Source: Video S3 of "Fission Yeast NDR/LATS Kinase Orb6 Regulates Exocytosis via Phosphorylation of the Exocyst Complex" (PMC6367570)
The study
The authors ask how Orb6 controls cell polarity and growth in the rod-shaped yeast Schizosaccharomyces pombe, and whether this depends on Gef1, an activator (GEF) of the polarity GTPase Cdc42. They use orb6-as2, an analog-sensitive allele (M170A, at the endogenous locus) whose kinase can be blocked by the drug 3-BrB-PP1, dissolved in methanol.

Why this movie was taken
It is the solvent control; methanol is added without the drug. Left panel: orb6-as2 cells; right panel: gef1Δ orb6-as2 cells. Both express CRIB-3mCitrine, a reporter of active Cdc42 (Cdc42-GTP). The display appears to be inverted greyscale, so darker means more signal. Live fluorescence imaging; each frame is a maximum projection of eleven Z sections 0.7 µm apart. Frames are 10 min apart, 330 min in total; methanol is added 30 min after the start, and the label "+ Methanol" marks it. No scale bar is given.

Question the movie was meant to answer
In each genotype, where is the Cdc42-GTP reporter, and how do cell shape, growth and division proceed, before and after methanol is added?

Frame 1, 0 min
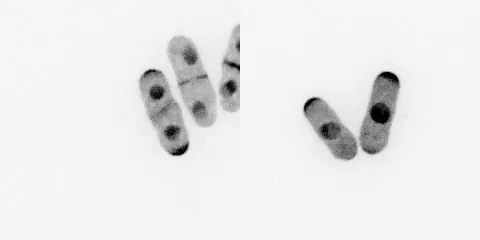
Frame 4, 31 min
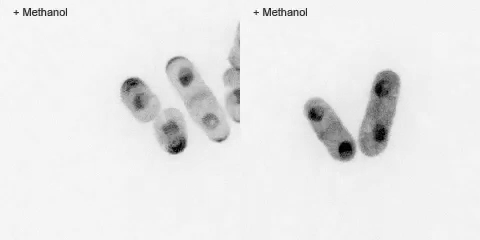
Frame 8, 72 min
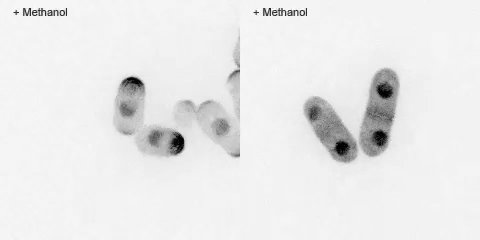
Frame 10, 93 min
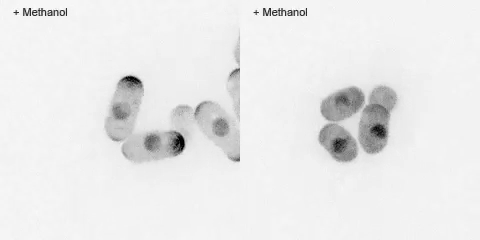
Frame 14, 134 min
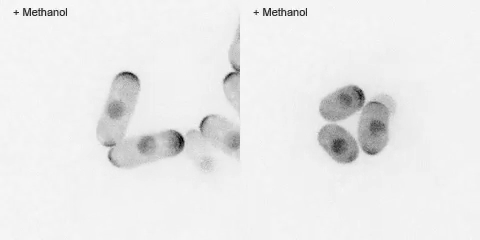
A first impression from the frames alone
Without Gef1, the daughter inheriting the mother's idle tip still chooses that tip but repolarizes last. Seen: at 0 min the smaller gef1Δ mother has CRIB at one tip and nothing clear at the other. After separation at about 82 min, the daughter inheriting the capped tip shows an old-end cap by 134 min. The daughter inheriting the bare tip stays diffuse and caps its inherited end only at about 165 min. Its newly made septal end stays bare. Inference: the inherited tip seems preferred even without recent Cdc42 activity, so landmark cues (for example Tea1/Tea4, not imaged) may define it. Recent activity may set how fast Scd1 can restart it. That would split two kinds of tip memory, spatial choice and timing, and Gef1 could normally hide the timing difference. The right-hand daughter of the larger cell inherited the end with a weak rim and capped at about 134–144 min, which is loosely in line. Caveat: one fully visible sister pair, and tilt can hide a weak cap.

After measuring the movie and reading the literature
Uneven restart of tip growth in sister yeast
In the one sister pair that could be scored, from a yeast cell lacking Gef1, active Cdc42 returned strongly to the inherited tip about 30 minutes later in the sister whose tip had been dimmer in the mother, but in two other cells, filmed with Orb6 blocked, the dimmer tip was not late, so a memory of past tip activity is not shown.

The tests this claim needs could not be run here: many untreated gef1Δ sister pairs with a scar stain, matched gef1+ controls, and landmark mutants. The one partial test, in drug-treated mmc5, came out against it.

Fission yeast daughters normally restart growth at the end inherited from the mother. The reader proposed that, without Gef1, the inherited end is chosen whatever its past, but restarts late if it was idle.

What is seen, in 1 of 1 scorable sister pair: the small gef1Δ mother has a strong cap at one tip (2.68 times side cortex) and weak signal at the other (1.44). After separation by 82 min, the daughter with the capped tip passes a ratio of 2 at 134 min, its sister at 165 min; from 93 min neither septal end rises. Ends are assigned from the swing at separation.

The 'idle' label is weak. That tip has a rim at 10 min (1.59 against 1.75 at the other tip), and only one frame precedes anaphase. The late sister begins to rise at 134 min. It was slightly smaller, and both sisters reach a strong cap at about 1200 square pixels, so size or cell-cycle stage could equally set the order.

A third daughter, from the larger cell, inherited a weak-rim tip. It passes 2 about 51 min after separation, as fast as the active-tip daughter (52 min) and faster than the late sister (83 min). At a threshold of 1.3, however, the three rank as the reader expects: about 11, 20 and 52 min. This lineage therefore decides nothing.

In mmc5, 2 of 2 gef1Δ mothers with one mostly stronger tip break the rule. In one, the weaker tip recovered about 20 min first. In the other, signals appeared together but the weaker tip reached a strong level first; that tip had also been the last lit before mitosis, so memory of very recent activity is not excluded. Orb6 is inhibited there and cells do not separate.

The source paper does not report this: text, Figure 1 and Figure S1 show no sister comparison. The nearest paper opened, PMC13741952, shows that growth history supports old-end dominance and that losing Rax1 delays old-end Cdc42. It also cites gef1Δ daughters of non-growing ends as precociously bipolar, unlike this daughter.

Conclusion: a real 30 min difference in one pair, best read as normal old-end-first restart with scatter or size dependence. Cause, landmark role and any hiding by Gef1 are untested.

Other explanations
1) Memory of tip activity sets timing (reader), about 20%. For: 1 of 1 pair; low-threshold ranking of 3 daughters; published Rax1 memory-of-growth. Against: high-threshold timing of the large cell's daughter; 2 of 2 mmc5 mothers; rim on the 'idle' tip.
2) Size or cell-cycle gate, the leading component within the best explanation. For: near-equal length and area at strong cap. Against: n = 2, and cap growth itself lengthens the cell, so partly circular.
3) Tilt, overlap or bleaching hiding an early weak cap, about 12%. For: mean cell grey fades from 128 to 192 and cells tilt. Against: projections of 11 sections, within-cell ratios, and the late sister is the brighter one.
4) Swapped ends in the upper daughter, about 3%: the septal ends stay opposed at the hinge.
Landmark choice (Tea1/Tea4) is compatible with all of these and was not imaged. That Gef1 normally hides a delay is untested: no matched gef1+ mother was available.

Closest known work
Nearest, opened (passages): PMC13741952 (Vickers & Das 2026). Old-end dominance needs growth of that end in the previous generation; Rax1/2-Ras1 carry the memory; in rax1Δ, old-end CRIB overtakes the new end 26 min rather than 16 min after separation. Same: growth history affects when Cdc42 returns to an inherited end. Differs: rax1Δ populations, not gef1Δ sisters. It also states, citing Hercyk et al. 2019, that gef1Δ daughters inheriting a non-growing end are precociously bipolar, and that in tea1Δ such daughters grow only at the new end; the daughter here capped only its inherited end. Left as new: one unreplicated gef1Δ sister pair with a 30 min difference.
Hercyk et al. 2019 (PMC7375822): tried, not in the open collection; known only through the paper above.
PMC6080602 (opened by keyword): Gef1/Scd1 and Tea1-Tea4-Pom1; no sister timing in the passage returned.
PMC3475658 (abstract only): division-site effects on new-end growth.

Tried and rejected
First mother-tip ratios rejected because mothers were merged; redone. Small-mother values from 21 min on may include the nucleus and were not used. The large cell's daughter was first measured with a mask including its tilted sister; redone with a clean mask, same strong-cap time. First mmc5 script crashed; hand-set axes drift off tips after division and fixed boxes include the nucleus in cell 1, so post-division order uses the cortical re-measurement and images. mmc5 cell 2 not scored. No matched gef1+ control: the mothers seen carry caps at both ends.

